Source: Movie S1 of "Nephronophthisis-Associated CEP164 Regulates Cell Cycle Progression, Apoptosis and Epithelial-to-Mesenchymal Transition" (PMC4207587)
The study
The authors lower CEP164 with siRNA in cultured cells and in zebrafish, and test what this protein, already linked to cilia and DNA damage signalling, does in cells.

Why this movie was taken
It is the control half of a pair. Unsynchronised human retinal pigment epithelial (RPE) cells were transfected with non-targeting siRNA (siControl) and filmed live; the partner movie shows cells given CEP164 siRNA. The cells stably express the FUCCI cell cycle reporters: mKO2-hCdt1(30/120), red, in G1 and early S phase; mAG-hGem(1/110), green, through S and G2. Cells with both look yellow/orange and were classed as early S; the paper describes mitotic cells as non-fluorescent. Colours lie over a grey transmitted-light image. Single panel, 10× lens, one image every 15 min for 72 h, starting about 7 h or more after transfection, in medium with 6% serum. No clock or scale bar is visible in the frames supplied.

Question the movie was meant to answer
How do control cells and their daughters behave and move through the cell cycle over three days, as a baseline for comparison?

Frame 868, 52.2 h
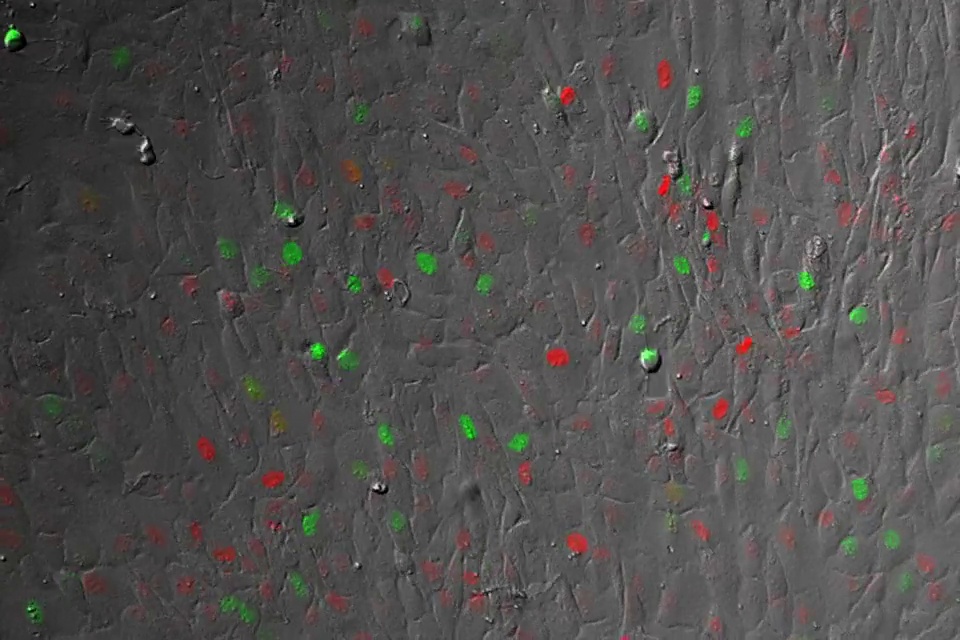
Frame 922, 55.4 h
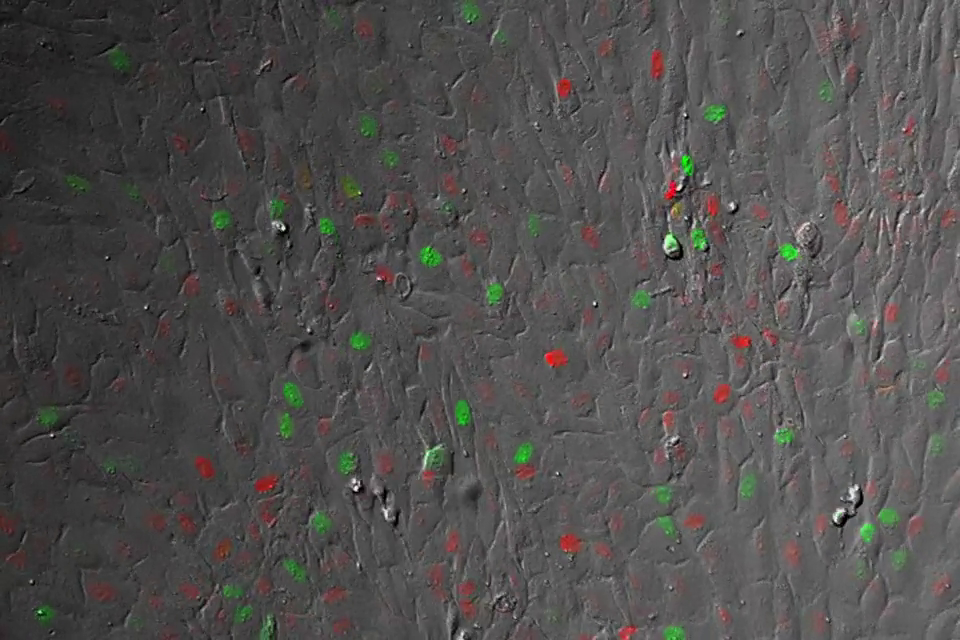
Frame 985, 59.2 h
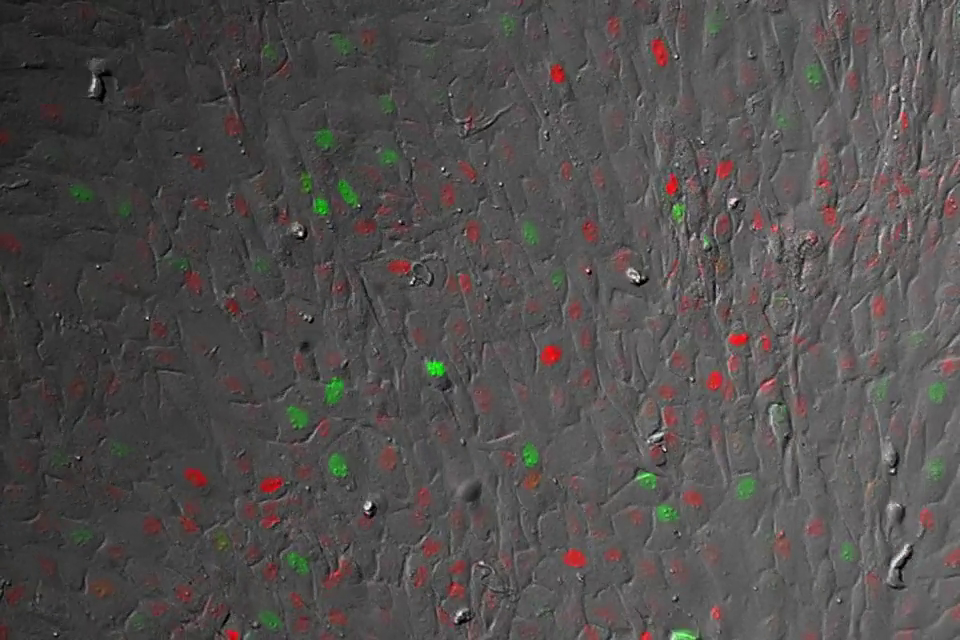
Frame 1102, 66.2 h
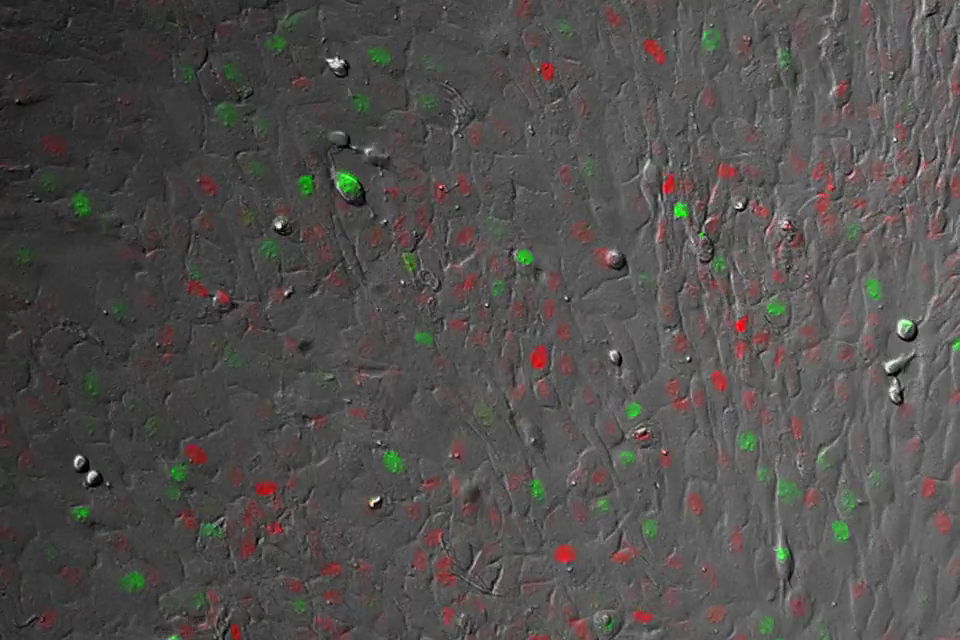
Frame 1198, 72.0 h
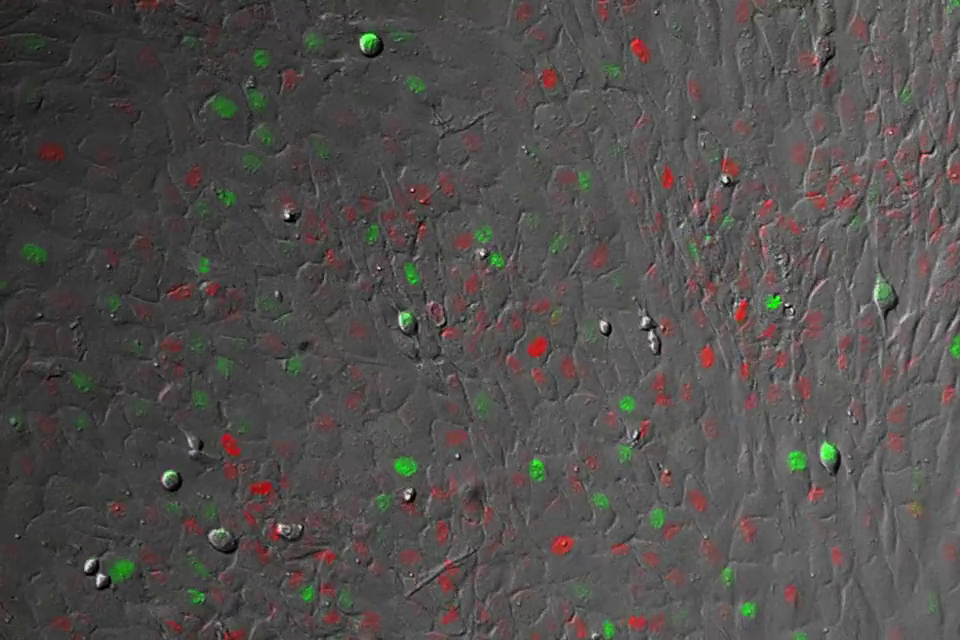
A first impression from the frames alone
An oval contour encloses a refractile remnant and curved Cdt1 signal: possible cell-in-cell or engulfed corpse. Seen: the beaded strand remains as a small refractile body for tens of hours with a Cdt1-positive nucleus against it. From about 61.7 h close-ups show a smooth oval or round outline around it, with Cdt1 signal as a short crescent or spot inside, clearest at 65.8-67.8 h. Established: retinal pigment epithelial cells are phagocytic, and engulfed cells can push the host nucleus into a crescent. Inference: a neighbour has engulfed the remnant, or has wrapped around a still-living cell. The notes treat it only as a dying strand.

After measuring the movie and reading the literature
Living cell rounds up around old cell debris
In one place in a control culture, a living human retinal pigment cell stays against a fragment of dead cell for about ten hours with its nucleus pressed flat and its outline round for a few hours, but the movie cannot show whether the fragment is inside the cell or only on top of it.

Epithelial cells can clear dead neighbours. The question is whether a control RPE cell is seen doing so. The decisive test, optical sections with a membrane marker, cannot be made from this movie, so uptake stays untested.

The picture described is there, in one cell. At 61-72 h a refractile body sits against a curved Cdt1-red nucleus, and from 66.4 to 71.5 h a smooth outline encloses both. It persists through dozens of distinct images, and bright-pixel clipping does not explain the crescent.

Tracing backwards changes the meaning. The crescent is the nucleus of a separate G1 cell seen below-left of the debris from about 52 h. The bright red nucleus that accompanied the strand earlier moves away. The debris was followed image by image from 29 to 41 h and by samples otherwise; divisions at the same site mean later material may have been added.

Against the debris the nucleus flattens from aspect ratio 1.54, the field median, to about 2.4, exceeding the 95th percentile in 32 of 47 images, without loss of total red. At 71.9 h the cell elongates again, which suggests it is alive, on one or two images. The simplest inference is that the outline is the host's own edge, with debris in it or on it.

Several results count against more. The outline score is matched by 8.6% of other refractile objects at its best and 24% later. Nucleus and debris change direction together, but the angles are jumpy, and a nucleus pressed flat must lie across the body, so this adds little. Automatic linking kept no pair, target included, for 5 h. A second corpse lay on a G1 nucleus for about 12 h and was gone by 70.6 h, leaving the nucleus intact. A rounded G1 cell elsewhere had a similar rim and no debris.

As a wider test, strongly elongated red nuclei were commoner near debris in Movie S1 with the target left out (13.6% of 398 measurements against 4.3% of 5,430), but not in Movie S2 (0 of 18 against 2.7%). No ring was seen in the two S2 regions viewed.

The paper counts apoptosis and cell-cycle phases, not corpse fate. RPE1 uptake of dead-cell bodies is published, and a crescent nucleus is an accepted mark of dead-cell engulfment in other normal lines. The observation holds; engulfment is possible, at about 0.4, and would be ordinary.

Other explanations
1. Debris on top of or between packed cells, crescent due to crowding: 0.45 (this overlaps with surface attachment in the best explanation). For: the corpse in a check looks superficial; a compact, rimmed G1 cell with no refractile body persists about 20 h elsewhere, so a rim with red inside needs no engulfment; 4.3% of measurements away from debris are equally elongated. Against: strong flattening is about three times commoner near debris in S1.
2. Whole red cell plus debris inside a neighbour (entosis): 0.06. For: smooth round outline, two green nuclei close by. Against: no entry event or vacuole seen, neighbouring nuclei are not crescents, the round outline is lost at 71.9 h.
3. The outlined cell is itself dying: 0.1. For: compaction and brighter peak red near 68 h. Against: integrated red kept, cell elongates again, but filming stops there.
4. Display artefact: 0.02. Against: dozens of distinct images and little clipping.

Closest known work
Nearest: PMC10356898 (passages read). RPE1 cells form dorsal actin cups of about 2-5 micrometres round annexin V-positive particles and take up dead cells. Same cell type and process; differs in small bodies and no long cell-cycle follow-up in the passages read.
PMC7864402 (passages read): normal epithelial and mesenchymal lines engulf dead cells of their own kind; a crescent host nucleus is a scoring criterion; all phases do it, G1 least (3.0%), G2 most (10.6%). Differs: fed heat-killed cells, other lines, mainly fixed samples.
PMC5505699 (passages read): mitosis-driven entosis in adherent cells by DIC time-lapse; a live mitotic cell enters, which is not seen here.
PMC10907354, PMC7563411 (abstracts only): crescent outer nucleus is typical of entosis.
Left as new: only a single, unproven, hours-long example in unfed RPE-FUCCI cells.

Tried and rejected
Nearest-neighbour tracking merged the nucleus with its right-hand neighbour and lost it; replaced by waypoint-guided watershed. A first version printed nothing. The edge-ring score failed to single out the target from red-nucleus controls (95th percentile mostly 0.77-0.96) or refractile controls. A co-movement track of a neighbouring bead and nucleus drifted about 10 px apart and was not trusted. Automatic pair linking broke within hours for every pair, so it cannot test lasting attachment either way. The idea that the crescent is the bright nucleus seen beside the strand at 21-41 h was rejected: that nucleus moves away to the upper right.

